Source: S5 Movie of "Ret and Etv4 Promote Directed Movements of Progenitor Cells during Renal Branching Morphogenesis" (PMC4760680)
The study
The authors culture fetal mouse kidneys, label rare single cells of the ureteric bud (UB, the branching epithelial tube that forms the collecting ducts) and follow them and their descendants by time-lapse, to study cell behaviour during branching and the roles of Ret and Etv4.

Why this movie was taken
It covers kidneys without mutant/wild-type mosaicism; labelled clones have the same genotype as their surroundings except for fluorescent reporters. Labelling is by Cre-induced MADM recombination in the UB. Epifluorescence is shown in greyscale: bright cells are labelled, the dimmer glow is the UB epithelium. The authors added coloured dots to mark tracked cells; colours distinguish cells, daughters or separate clones, not genotype. Several clips run in sequence, named top left (Fig 6G first, Fig 6J last; the caption lists only 6G-6I). The clock, in hours, belongs to each clip: first frame 0 hrs, last frame 14 hrs of its own clip. Frame interval is not stated for this movie; no scale bar in the frames shown.

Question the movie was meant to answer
When all cells share a genotype, where do individual UB tip cells and their daughters go, relative to each other and to the tips and trunks, as the UB grows?

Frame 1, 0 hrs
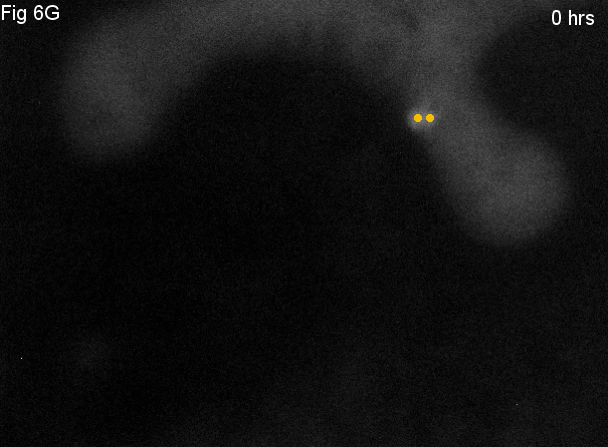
The ureteric bud is growing as a branched epithelial tube, and this field catches two of its branches. Each ends in a rounded, swollen tip, or ampulla, and both join a shared trunk. The dark space around them is probably occupied by metanephric mesenchyme, which carries no reporter. From other work, the mesenchyme secretes GDNF, which activates Ret on tip cells and, through Etv4 among other targets, sustains proliferation and branching. Tip cells are progenitors: some descendants stay in the advancing tip, while others are left behind to build the trunk. Tip cells can also round up into the lumen to divide, and a daughter may reinsert some distance away, so sisters need not remain neighbours.

Here the labelled cells match their surroundings in genotype, so their paths should show how cells sort between tip and trunk without Ret or Etv4 differences between neighbours.

At the start, the tracked clone sits in the narrower stalk behind one ampulla, on the wall facing the other branch. Two same-coloured marks lie over one small bright patch, suggesting two adjacent cells, perhaps recent sisters, though blur prevents me from resolving them. The question now is whether they hold this place, separate, or move toward the tip.

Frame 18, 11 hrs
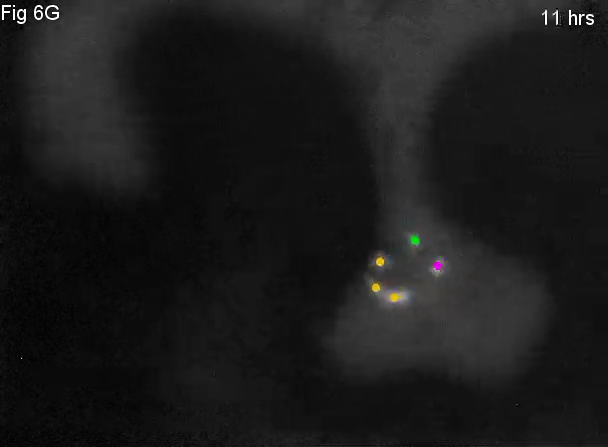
The ureteric bud branch is elongating and starting to divide: its ampulla advances and swells as a round sac through about 5 hrs, broadens by 8 hrs, and by 11 hrs has two lobes separated by a shallow cleft. Local proliferation and cell rearrangement in response to GDNF-Ret signalling probably drive this. The stalk behind becomes longer and thinner, which would fit cells intercalating as others are left behind to form trunk.

The tracked cells are not left behind. They travel with the ampulla and now occupy its base, so the "stalk" position I gave them earlier is better read as the rear margin of the tip. By 4 hrs the pair has separated along the branch axis, and at 6 hrs there are three same-coloured marks, suggesting that the leading cell, a long bright body at 4-5 hrs, divided, or that overlapping cells became resolvable. Two differently marked cells also appear at 6 hrs, perhaps separate clones entering focus or gaining reporter. All five remain near the tip-trunk boundary, loosely dispersed, without entering the new lobes' leading edges.

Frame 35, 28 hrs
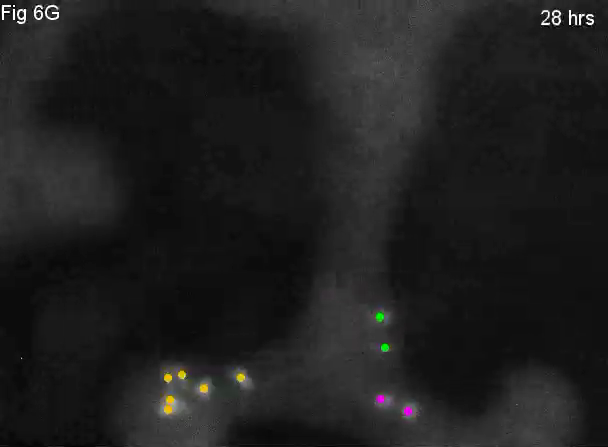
The ureteric bud completes a bifurcation, and cells that shared one ampulla base are sorted into different parts of the tree. The cleft deepens by 14-17 hrs, then the two lobes diverge as separate ampullae, with new stalks forming behind them through 28 hrs.

The original clone follows one daughter branch and grows from three marks to four by 20 hrs and six by 28 hrs. Five now lie in or at the rear of that ampulla, while one trails in its new stalk, so a single clone supplies both tip and trunk. The other two marked cells each become a pair, by 14 and 21 hrs; the later one looks compact and bright at 20 hrs, which fits mitotic rounding an hour before it splits. One pair stays at the fork, turning from across the branch to along it, as intercalation in a lengthening tube would produce. The other lags at the base of the second branch as its tip advances.

With matched genotypes, starting position, local growth and chance probably decide who keeps up.

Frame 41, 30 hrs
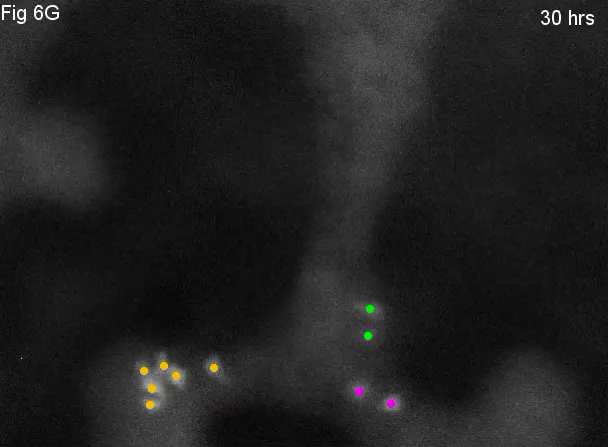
The ureteric bud tree makes only modest progress in these two hours. No tracked cell divides: the clones stay at six, two and two. Most of the displacement is shared by trunk, fork and both tips, so it reflects tissue growth or drift of the explant rather than cell migration.

Within that shared movement, the large clone rearranges slightly. Two closely spaced sister or cousin cells move apart, while a cell between the main group and the trailing cell closes up on the group. Five cells now form a loose cluster at the rear of the ampulla. The sixth remains behind in the stalk but falls no farther back, so its trunk fate is not yet settled.

The fork pair stays aligned along the trunk wall. The third pair spreads slightly along the base of the second branch, still far behind its tip. Neighbour exchange in the epithelium probably produces these small shifts, with clonal relatives dispersing but remaining in the same region.

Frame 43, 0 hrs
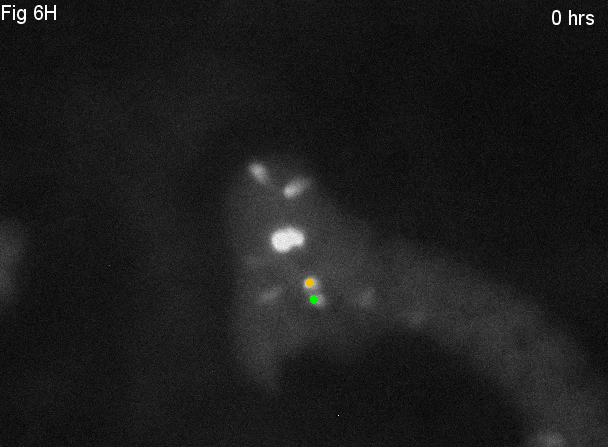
The first clip ends with its clones unchanged at 30 hrs, and the movie moves to a different ureteric bud branch, so nothing here descends from the cells followed so far. This bud's curved trunk opens into a broad end with two opposed lobes, one blunt and one tapering, which suggests a tip already beginning to bifurcate.

Labelled cells are more numerous here. Two elongated ones at the blunt lobe's end converge toward its interior, as columnar cells spanning the wall from base to lumen would. The brightest patch has two bulges and is probably at least two touching cells.

The two tracked cells sit almost in contact in the middle, between the lobes and near the trunk's entrance. Their different marks could denote sisters or unrelated neighbours. From this central place, small differences in position could send them into opposite lobes, or leave one or both behind in trunk, again without a genotype difference to bias the outcome.

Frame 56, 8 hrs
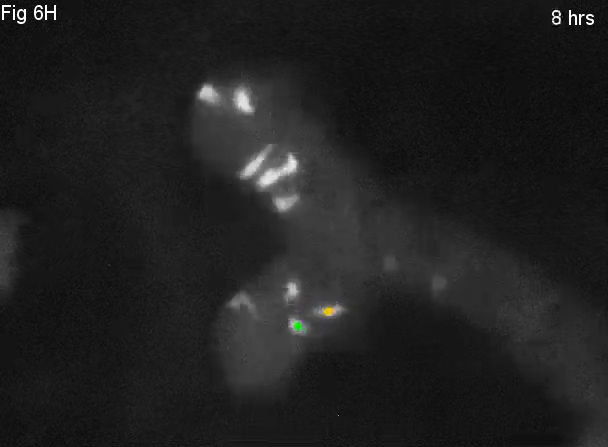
The ureteric bud tip completes a bifurcation, carrying labelled neighbours into different branches. A cleft opens between the lobes by 4 hrs and deepens through 8 hrs. The blunt lobe extends fastest, while the tapering one rounds into a second ampulla. Two labelled cells stay at the extending lobe's front, becoming wedge-shaped but not dividing.

The bright patch resolves into three cells by 1 hr and about four by 4 hrs. One looks compact at 4-6 hrs, and by 8 hrs several are slender and lie across the wall beside the cleft. This fits rounding, perhaps mitotic, followed by reinsertion as columnar cells, although overlap makes exact divisions uncertain.

The tracked cells do not divide. They separate by 4 hrs: one sits at the rounded ampulla's base, while the other, initially nearer the blunt lobe, elongates toward its junction with trunk. Two faint trunk cells keep their spacing, so local neighbour exchange appears greater in the remodelling tip region.

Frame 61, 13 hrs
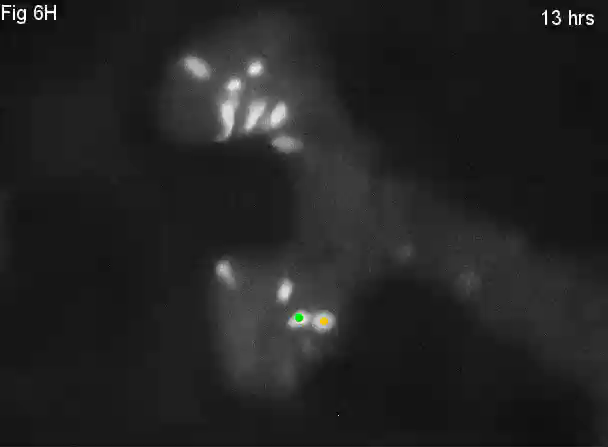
The ureteric bud's two new tips move apart as growing ampullae, and the cleft between them opens into a broad bay. In the faster lobe, the cells facing the cleft settle into a row: by 11 hrs three stand parallel, like columnar cells spanning the wall, while a fourth lies flatter at the neck. One of the two front cells persists; between 11 and 12 hrs the other is replaced by two small, compact, separated bodies. This fits division, with daughters parting quickly, though overlap with the cell beneath leaves parentage uncertain.

The tracked cells remain single. The more trunkward one stays elongated through 12 hrs, then abruptly rounds and draws up to its partner by 13 hrs, probably entering mitosis as its body shifts toward the lumen. Both now sit at the rear of the same ampulla, so their earlier separation did not send them into different branches.

The faint trunk cells drift somewhat apart, consistent with modest trunk elongation.

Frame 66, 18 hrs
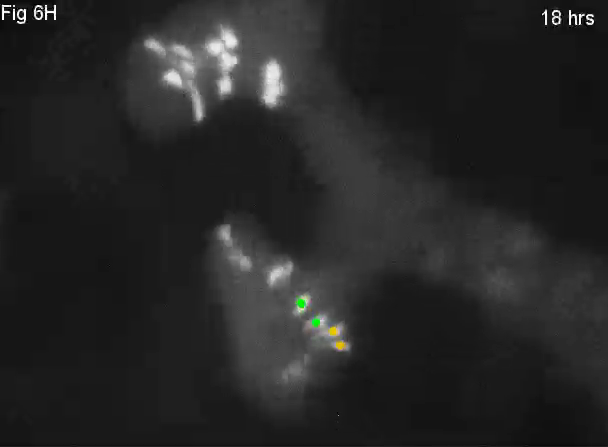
The ureteric bud tips are now in a burst of division, and both tracked cells take part. The rounding I read as mitotic at 13 hrs is borne out: the trunkward cell has become two by 14 hrs, and its partner, round at 14 hrs, has become two by 15 hrs. One daughter of that second division parts quickly toward the cleft, while the trunkward sisters close up again at 16 hrs. By 18 hrs all four line the ampulla's rear, the two sister pairs side by side without intermixing. An unmarked neighbour also splits by 15 hrs, so dividing cells are not confined to the leading edge.

In the faster lobe, the columnar row breaks up as two cells swell and round at 14 hrs. More bodies crowd the interior by 18 hrs, while one slender process still reaches the cleft wall. This fits mitosis near the lumen, with a basal process possibly guiding one daughter back, although overlap hides the lineages.

The rear ampulla broadens across its axis, perhaps preparing to branch again.

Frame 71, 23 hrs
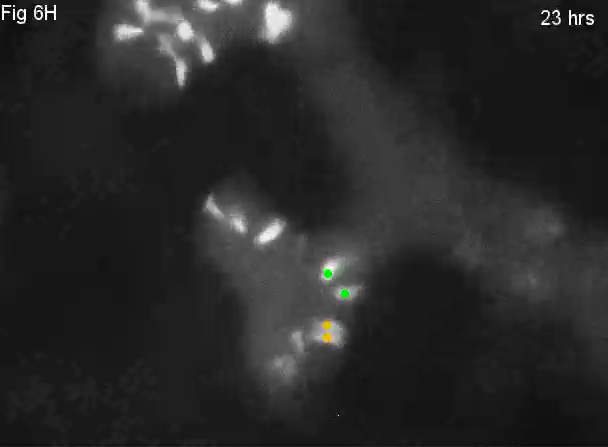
The ureteric bud's rear ampulla begins to bifurcate, and the two sister pairs that lined its base are being sorted apart. The ampulla lengthens across its branch axis and becomes T-shaped, one lobe extending toward the first branch and the other away, supporting the earlier hint of rebranching.

No tracked cell divides. The pair from the second division shifts toward the stalk, sitting at its junction with the ampulla by 23 hrs, while the other pair rotates and stays with the far lobe's base. The gap between pairs hardly changes through 21 hrs, then opens abruptly by 22 hrs, so that by 23 hrs the nearest cells of the two pairs are almost twice as far apart. Their order along the tube flips around 20 hrs: the descendants of the more trunkward cell, closest to the trunk until 18 hrs, now lie farther from it. Stretching of the base as the lobes diverge, turning of the ampulla on its stalk, and neighbour exchange could each contribute without genotype differences.

Labelled neighbours in the near lobe become slender and sharply outlined, and in the faster lobe crowded bodies spread into spindles meeting the wall, consistent with post-mitotic reinsertion as columnar cells.

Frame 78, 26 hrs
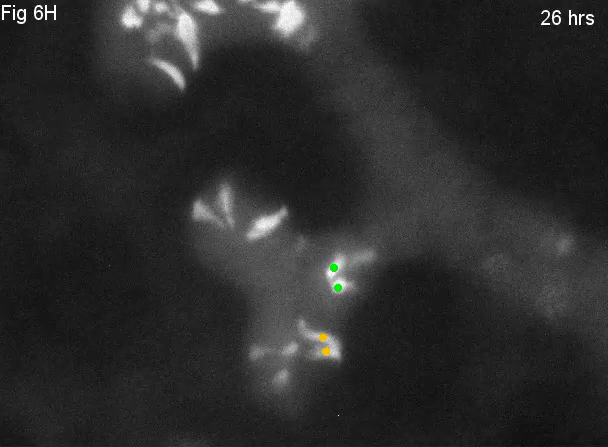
The ureteric bud's second ampulla continues to bifurcate, and its two sister pairs are drawn further apart. The far lobe carries one pair outward along its wall while the other stays where stalk meets ampulla, so the gap between them widens by roughly half again. No tracked cell divides. The stalk-side sisters move slightly closer, and a faint elongated body stretches from them along the stalk, perhaps a cell process or an unmarked neighbour. The far-lobe sisters change from a compact patch into an angled pair, one arm reaching toward the interior, which fits post-mitotic cells regaining columnar shape.

In the near lobe, two cells fan into a V with narrow ends meeting inward, as wedge-shaped columnar cells would around a curving tip. In the first branch, one cell becomes a crescent along the wall.

The clip ends here: each sister pair remains together, one in a new tip and the other at the tip-trunk boundary, despite matched genotypes. Whether the latter becomes trunk is unresolved.

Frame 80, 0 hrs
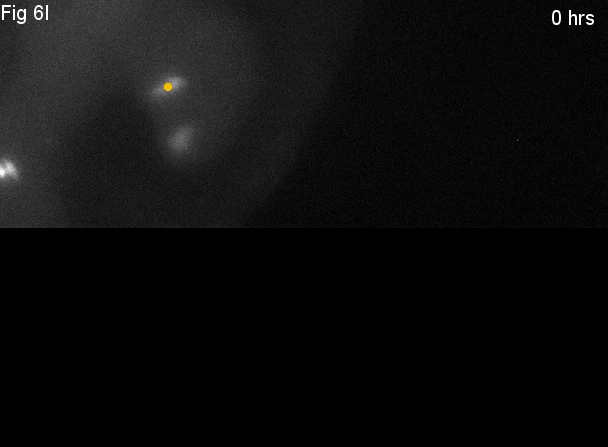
The movie now turns to another ureteric bud, so none of these cells descend from the sister pairs last seen at 26 hrs. Two arms of epithelium appear to join in an inverted V around a darker cleft, probably filled with mesenchyme. One arm is broad and rounded, as an ampulla would be, though its glow is too faint and blurred to separate tip from stalk with confidence. The dim zone beyond it ends at a slanting border, probably the explant's edge, which would place this arm in the outer kidney where tips normally lie.

A single tracked cell lies near the wall facing the cleft, elongated across the wall as a columnar cell would be. One unmarked labelled cell sits nearby, farther along the arm and apparently out of focus; a brighter cluster occupies the other arm. Starting from one cell allows a cleaner test of whether daughters stay together or separate between tip and trunk.

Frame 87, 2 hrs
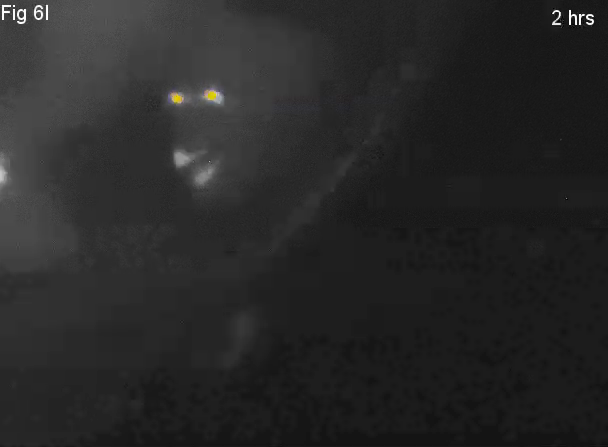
The tracked ureteric bud cell has probably divided, and its daughters are already apart. One elongated body at 0 hrs becomes two marked cells by 1 hr, one near the cleft wall and the other deeper in the arm, joined by a faint band. By 2 hrs they are compact, bright and only slightly farther apart, so most of the separation came early. This fits mitosis-associated dispersal as described in other work: one daughter keeps the parent's basal attachment while the other, released toward the lumen, can reinsert elsewhere. Rounding is not seen, however, so two overlapping cells simply becoming resolvable remains possible.

The unmarked neighbour becomes rounder at 1 hr and is replaced by two bodies by 2 hrs, one a wedge with its broad end at the cleft wall, as columnar cells look. It too may have divided, although sharper focus at 2 hrs could have revealed an existing pair. Neither pair has yet been sorted between tip and trunk.

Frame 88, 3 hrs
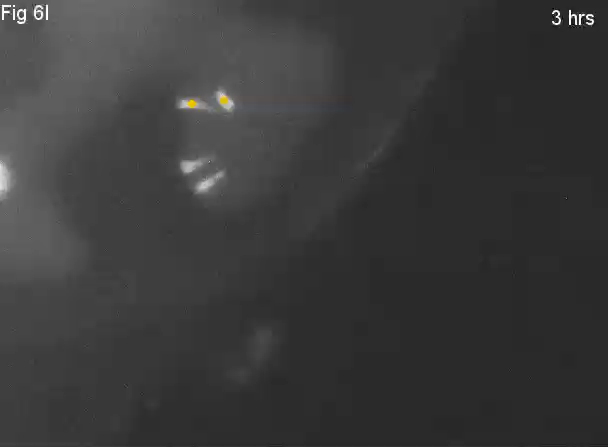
The tracked ureteric bud cell's probable daughters are leaving their compact state and regaining epithelial shape. The one at the cleft wall stretches inward, its broad end still on the wall and its narrow end pointing toward its sister, as a columnar cell anchored basally would look. The deeper one also lengthens, but is tilted relative to its sister, so it may be in or near the lumen, or beginning to reinsert. This change from compact to elongated within an hour fits cells finishing mitosis, and modestly strengthens the case for division.

The daughters get no farther apart; most of their displacement is shared with their neighbours and so reflects tissue growth or explant drift. The unmarked pair now forms two parallel wedges along the cleft wall, probably both columnar, although sharper focus accounts for part of this clarity. The arm's rounded outline is also clearer, supporting an ampulla, with both pairs still on its cleft-facing side.

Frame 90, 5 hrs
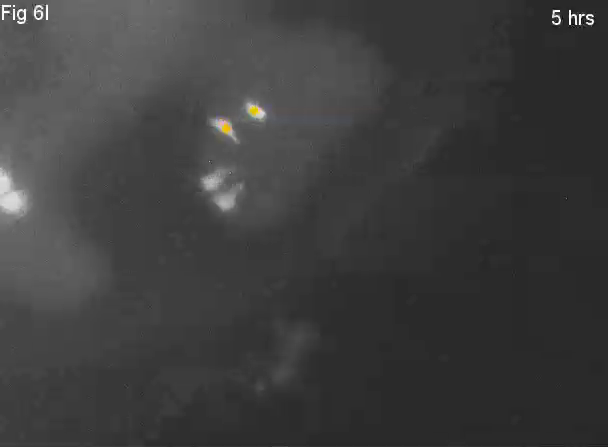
The ureteric bud daughters settle into the epithelium as close but separate cells. Their gap stays almost constant while the line between them tilts, and the wall-side daughter shifts modestly toward the unmarked pair. That daughter swings its narrow inner end away from its sister, so their earlier alignment was probably not a lasting connection. By 5 hrs its broad end faces the wall and its narrow end points inward, converging with those of the unmarked cells, as columnar cells around a shared lumen would. The deeper daughter stays shorter but now lies nearly parallel to its sister, which fits reinsertion nearby, though its contact with the wall cannot be seen.

Most movement is shared, with the explant border also shifting outward, so tissue spreading or drift carries the cells along. The unmarked pair broadens at the wall, perhaps as nuclei and cytoplasm move basally, although softer focus could contribute. No tracked cell divides, and both daughters remain in the probable ampulla.

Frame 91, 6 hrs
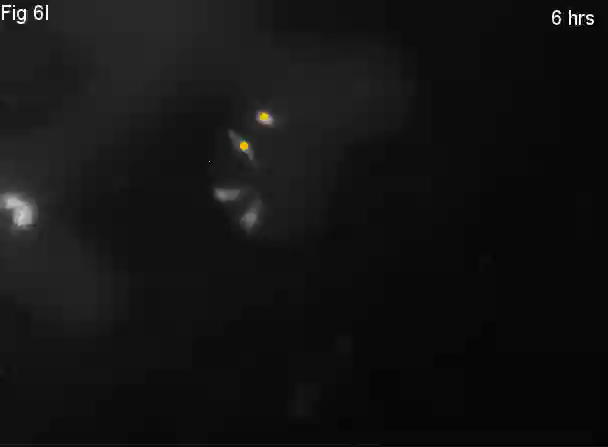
The ureteric bud ampulla keeps its two daughters close while the epithelium around them remodels. About half or more of the movement is shared with the cluster in the other arm, so it is explant drift. Beyond that, the wall-side daughter shifts inward and toward the unmarked pair, while the deeper one lags. Their line tilts further, but the gap barely changes.

The wall-side daughter loses its broad basal end and becomes a spindle, thickest at mid-length and tapering toward both wall and interior. Its nucleus and cytoplasm have probably moved away from the wall, as nuclei do in pseudostratified epithelia. The deeper daughter remains short, with no visible attachment to the wall, so its reinsertion is still unproven.

The unmarked cells spread apart by about half again at the wall while their inner ends still converge, as wedge-shaped cells would around a curving tip. Local growth or an intercalating unlabelled neighbour could separate them. No tracked cell divides, and the overall dimming affects the whole image, so it does not indicate reporter loss.

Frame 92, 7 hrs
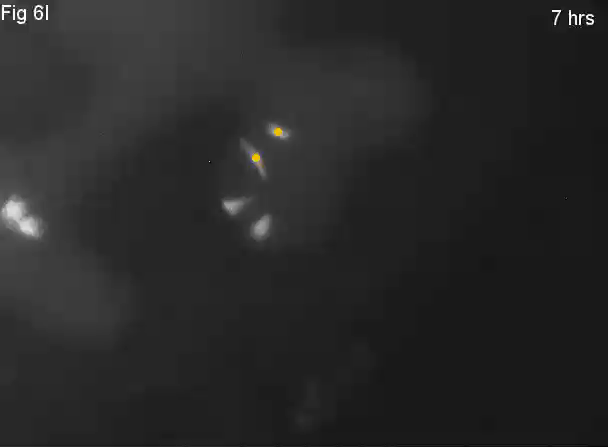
The ureteric bud arm carries its labelled cells away from the opposite arm while they keep nearly the same spacing. All four shift the same way, two to three times as far as the other arm's cluster, so more of this movement than before is local growth or spreading apart of the arms, with the rest drift. The daughters' gap and their distance from the unmarked pair barely change, so the neighbour shifts of the last hour have paused.

Cell shape changes more than position. The wall-side daughter remains a slender spindle with a clearer inner end, and its sister lengthens slightly along a roughly similar axis, which fits continuing reinsertion, though its wall contact is still unseen. One unmarked cell becomes a wedge with a fine inward process, as a columnar cell with a basal nucleus would. The other shortens to a teardrop, perhaps rounding early, or its process may have left focus. In the other arm, the curved patch now shows two bulges, probably two touching cells. No tracked cell divides.

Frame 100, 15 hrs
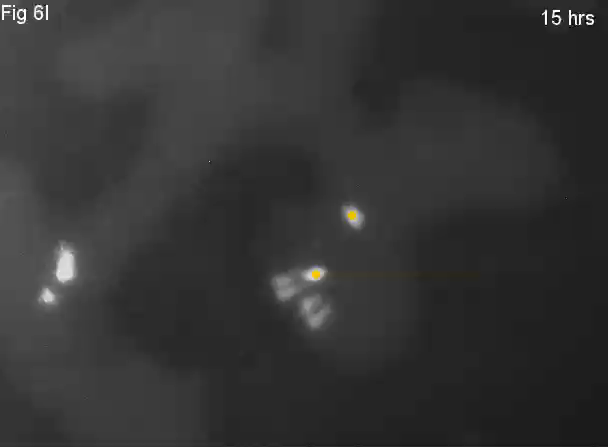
The ureteric bud ampulla resolves into two diverging lobes, and the two daughters of the tracked cell are separated by its bifurcation. One lobe extends toward the explant border and the other alongside the cleft. Both were already faintly outlined at 7 hrs, so my single rounded ampulla was too simple. The daughters' gap roughly doubles by 11 hrs, then holds steady. The wall-side daughter advances with the cleft-side lobe, overtaking its unmarked neighbours' progress and ending against them; its sister stays near the fork. Drift moves everything, but cannot change these relative positions. Lobe growth plus neighbour exchange probably does.

The wall-side daughter shortens from spindle to compact body by 10-11 hrs and stays so without dividing. That is long for mitosis, so a tilted orientation or position near the lumen may explain it.

The two unmarked cells probably both divide between 12 and 14 hrs, becoming about four blurred bodies that form two close pairs by 15 hrs, though overlap hides exact parentage.

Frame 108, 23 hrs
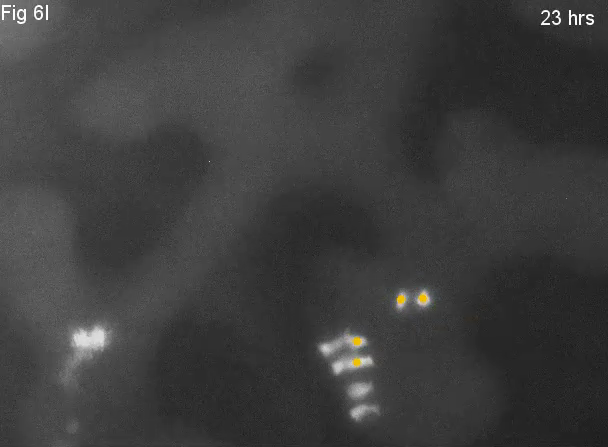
The ureteric bud's two lobes keep separating, and both tracked daughters divide on opposite sides of the split, so one founder now has four descendants in two places. The fork cell becomes two by 16 hrs and the lobe cell by 20 hrs. The lobe cell's compact shape from 10-11 hrs onward was therefore mostly not mitosis, since it divided about nine hours later.

Each new sister pair stays together. The fork pair pivots with its gap nearly constant, remaining near the junction with the advancing lobes, while the other pair joins four unmarked cells along the cleft wall. That group spreads by roughly 30-40% along the wall, and its crowded bodies become roughly parallel, as columnar cells would after reinserting. Growth of the lobe probably stretches the row, though by 22 hrs tracked and unmarked cells overlap, obscuring each cell's full shape.

Most displacement is drift, shared with the other arm, where a rounded patch broadens into two bulges, perhaps another division.

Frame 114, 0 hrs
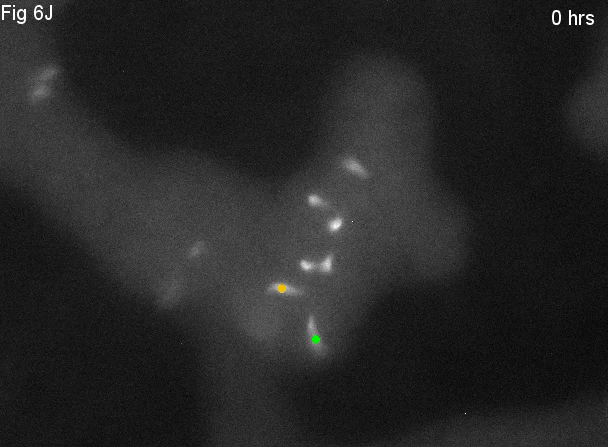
The previous clip ends with its four descendants unchanged at 23 hrs, two near the fork and two in the cleft-side lobe. The movie now turns to another ureteric bud, unrelated to them. Here three limbs of epithelium meet at a broad junction. One forks into a long rounded lobe and a shorter one, as a bifurcating tip would; which of the other two leads back to the parent trunk is unclear.

The two tracked cells lie around the junction, well behind those lobes, so they may be in trunk or at a tip's rear margin. One is a spindle tapering at both ends. The other has its broad end near the outer wall and its narrow end inward, as a columnar cell would. Different marks suggest separate clones, or at least separately followed cells.

Several unmarked cells extend toward the forked end, including two bodies joined by a thin band, perhaps recent sisters or touching neighbours. With matched genotypes, any sorting should reflect position, division and tissue growth.

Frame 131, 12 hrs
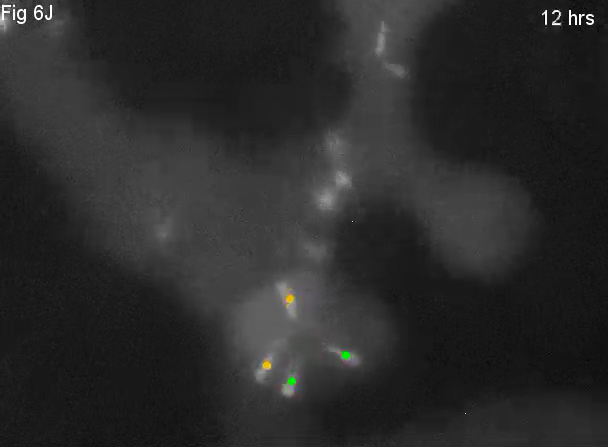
The ureteric bud is building a new ampulla at the former junction, and both tracked cells divide into it. My "trunk or rear margin" reading now looks wrong: by 9-12 hrs this region is a rounded, broadening tip.

The wall-side cell becomes two adjacent compact bodies by 4 hrs, when the other is still a bright sphere, probably mitotic. By 5 hrs that one too has divided, its daughters already several cell widths apart, which fits luminal division and reinsertion away from a sister. The first pair also parts quickly, its gap nearly tripling by 5 hrs, and three of the four daughters are elongated by 6 hrs. By 12 hrs all four point inward around a darker centre, probably the lumen. Both sister gaps have widened overall, to nearly similar distances, and one daughter from each clone becomes closer to the other than to its own sister.

The row of unmarked cells lags in the narrowing connection behind, a likely new stalk, while the stalkward daughter draws away with the ampulla. Beyond it, the forked branch elongates, its shorter lobe rounds up, and an unmarked cell in the longer lobe probably divides by 4 hrs.

